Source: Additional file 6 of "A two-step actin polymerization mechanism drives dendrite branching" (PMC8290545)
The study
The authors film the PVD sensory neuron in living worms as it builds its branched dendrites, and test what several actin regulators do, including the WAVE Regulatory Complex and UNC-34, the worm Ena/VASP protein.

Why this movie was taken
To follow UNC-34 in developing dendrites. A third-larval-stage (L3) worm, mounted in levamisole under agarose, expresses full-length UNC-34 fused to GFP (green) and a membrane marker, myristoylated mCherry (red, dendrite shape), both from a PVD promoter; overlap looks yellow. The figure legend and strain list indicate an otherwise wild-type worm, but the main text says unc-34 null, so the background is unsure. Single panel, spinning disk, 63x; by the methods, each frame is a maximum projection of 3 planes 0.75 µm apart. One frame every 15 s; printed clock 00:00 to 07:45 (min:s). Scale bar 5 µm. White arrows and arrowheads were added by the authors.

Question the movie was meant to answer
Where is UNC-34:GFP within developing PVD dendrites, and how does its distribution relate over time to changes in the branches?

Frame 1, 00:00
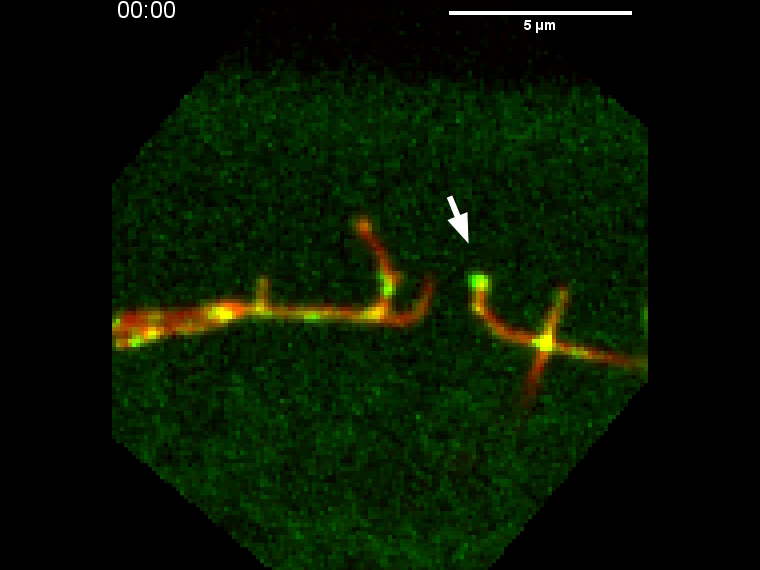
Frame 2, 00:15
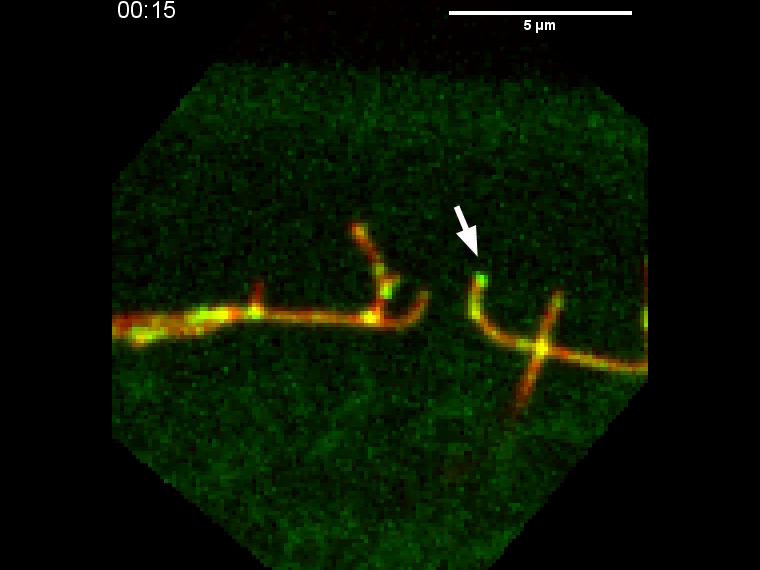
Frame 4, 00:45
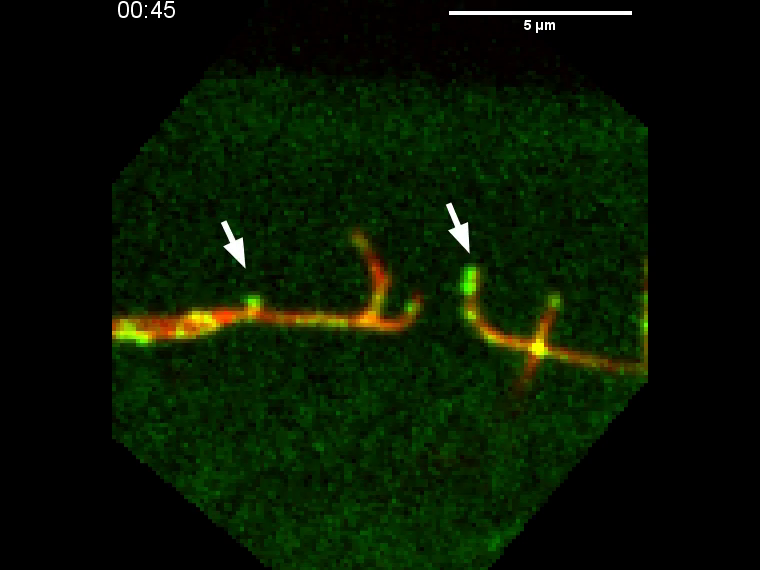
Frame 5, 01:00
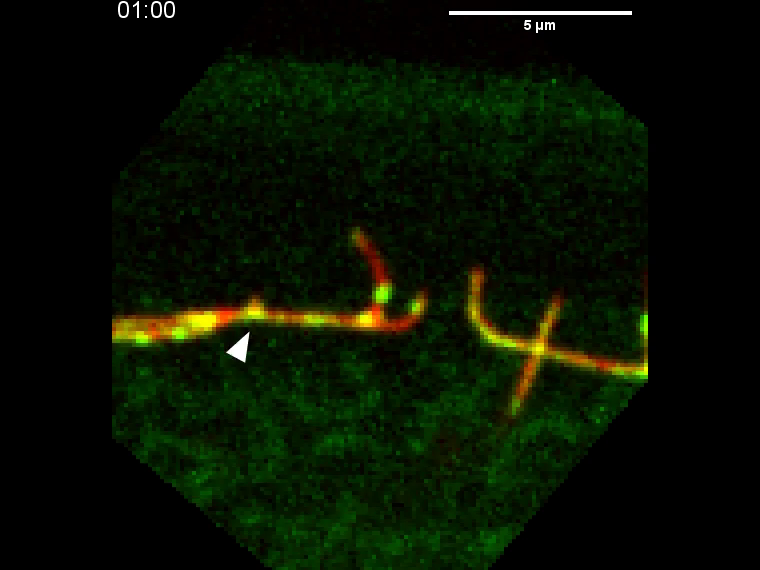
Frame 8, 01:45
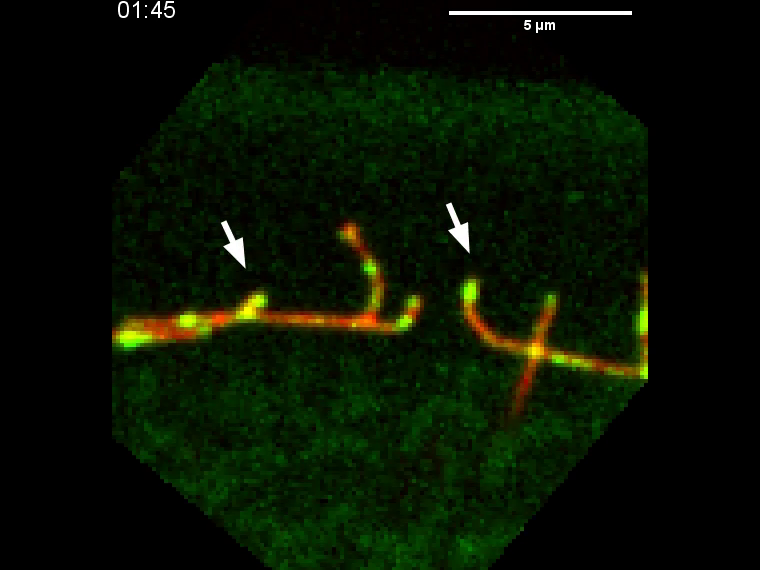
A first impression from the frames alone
UNC-34 may travel outward along the shaft in repeated pulses that reach the opposing tip. Seen: UNC-34 brightens mid-shaft, then at the branch base or bend, then at the opposing tip. The sequences are 00:00 to 00:45, 01:00 (mid-shaft) to 01:15 (base) to 01:45 (bend and tip), 03:15 to 03:45, and most cleanly 05:30 (mid-shaft) to 05:45 (bend) to 06:00 (tip). A shaft patch also lies farther distally at 06:45 than at 06:30. The notes treated these as separate local events. Inference: a propagating actin wave or moving actin patch may deliver UNC-34 to the tip. Against it, bend and tip signal at 05:00-05:15 has no clear shaft precursor, and at 06:30 shaft and tip are bright together. With 15 s sampling, each sequence rests on only two to four frames.

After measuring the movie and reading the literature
Bright UNC-34 patches flicker; outward travel unproven
Along one growing worm dendrite, patches of an actin-regulating protein flare and rarely last a single 15-second frame interval, and they reach the tip in an outward order no more often than chance would give, so the film does not show that they travel.

The tests that would settle this claim, second-scale imaging or following one marked patch, cannot be done on this movie. The tests that can be done do not support travel to the tip: the hook tip brightens after a shaft-then-bend chain in 3 of 6, 1 of 4 or 1 of 3 events depending on threshold, no more than in shuffled frames, and outward bias appears in 1 of 4 neurite paths, p = 0.11 after correction.

What is seen is real. After registering the worm on the membrane channel and tracing each frame, UNC-34:GFP forms patches, the stronger ones two- to three-fold above their surroundings relative to mCherry. Two of the reader's four sequences are clear: positions 10-20-22-33 at 01:00-01:45 and 14-33-37 at 05:30-06:00. One is partial. The 03:15 one fails, because the tip is already bright. The tip is also bright before the 01:00 sequence begins.

There is a hint to report fairly. On this path patches shift outward between frames more than inward (uncorrected two-sided p = 0.03), in green and not red, and mid-shaft brightness predicts the branch base one frame later (r = 0.46, about 0.04 after correction for 10 pairs). But four of 31 transitions carry the bias, the base-to-tip part alone shows none (p = 0.33), bend-to-tip correlation is -0.11, and a differently built test gave p = 0.18. Counted as events, mid to base is 4 of 7 at best (p = 0.057). The other three paths lean slightly inward. Membrane signal alone can produce a strong asymmetry on the right neurite, so shape change can mislead this statistic.

Timing is the limit. A patch hardly predicts itself 15 s later (autocorrelation 0.04), so linking patches between frames is guesswork. Implanted pulses show that four strong, slow pulses would usually be caught, but two, or fast ones, usually missed. Travel is unproven, not disproved.

My reading (inference, about 65%) is brief local recruitment, sometimes in outward order by chance. Its cause is untested. It fits the source paper, whose Figs 5 and 7 show local enrichment at branch sites and tips and no shaft travel; Figs 1 and 6 and Figure S1 add none. An earlier PVD study reports UNC-34 puncta throughout the dendrites and fluctuating actin. Fly dendrites have actin patches moving both ways. Only an outward bias of UNC-34 in this neuron would be new, and I give that 15%. All of this rests on one worm.

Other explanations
(1) Real travelling patches, mostly within the shaft and into the branch base: about 20%. For: shaft-only asymmetry p = 0.035, mid->base r = 0.46, runs 10-20-22-33 and 5-19-29-33. Against: carried by four transitions, 1 of 4 paths, p = 0.11 corrected, bend->tip r = -0.11, event count 4 of 7 at best. Apparent best speed ~5 um/min (a check lag profile, 27 px per 15 s; patch identity not established) exceeds fly actin blobs (1.4 um/min, LifeAct) and cultured-neuron actin waves (2-3 um/min).
(2) Image artefact: about 10%. For: green is offset from red by 1-2 px, more in a few frames such as 28; contrast and focus vary; the membrane channel alone gives a strong asymmetry on the right neurite (p < 0.001), so shape change can fool the statistic. Against: dropping frame 22 or the terminal samples strengthens the effect; red has the opposite sign on this path.
(3) Hook length change shifting the tip sample: about 5%. Tip ratio versus hook length r = 0.28, p = 0.13.
(4) If 'opposing tip' means the right neurite across the gap: no significant lag in 16 tests, smallest p 0.06, and no continuous path in view.

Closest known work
Nearest, same neuron and protein: PMC6605669 (opened). Functional mCherry::UNC-34 forms puncta throughout PVD dendrites and at 100% of 33 tertiary tips; LifeAct fluctuates strikingly while mCherry stays steady. Differs: UNC-34 shown as stills; headings say 'localization and trafficking' but the text retrieved gives no movement, speed or direction.
Nearest for motion: PMC6168249 (opened). F-actin blobs move both ways in Drosophila class IV dendrites, 1.4 um/min, 52.9% anterograde, stalling where branches form. Differs: F-actin marker, fly, no outward bias.
PMC4805541 (opened): outward actin waves, 2-3 um/min, 1-2 per hour, cultured neurons; a search for Mena/VASP returned no passage.
PMC8290545 (source, opened): local recruitment.
Abstracts only: PMC13400641, PMC6370339.
Left as new: only outward-biased UNC-34 movement in a PVD shaft, which these data do not establish.

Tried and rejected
Two-lag speed scan: p = 0.18 outward, 0.88 inward. Lag-2 asymmetry not significant in ratio, log or linear GFP. Three-region chain counts: none above shuffle. Tip-onset and shaft-onset event counts: none above shuffle; best is mid->base 4 of 7, p = 0.057. Longest branch, right neurite, left shaft: no outward bias; best-of-four corrected p = 0.11. Red asymmetry on the right neurite, p < 0.001, probably its tip lengthening. Additional file 7: slanted red tracks before registration reflect drift; 19 registered frames tested, nothing found. Across-gap link to the right tip: none. 'Not real' in the novelty field refers to the claimed shaft-to-tip pulses, which do not exceed shuffled frames; the patches themselves are real.

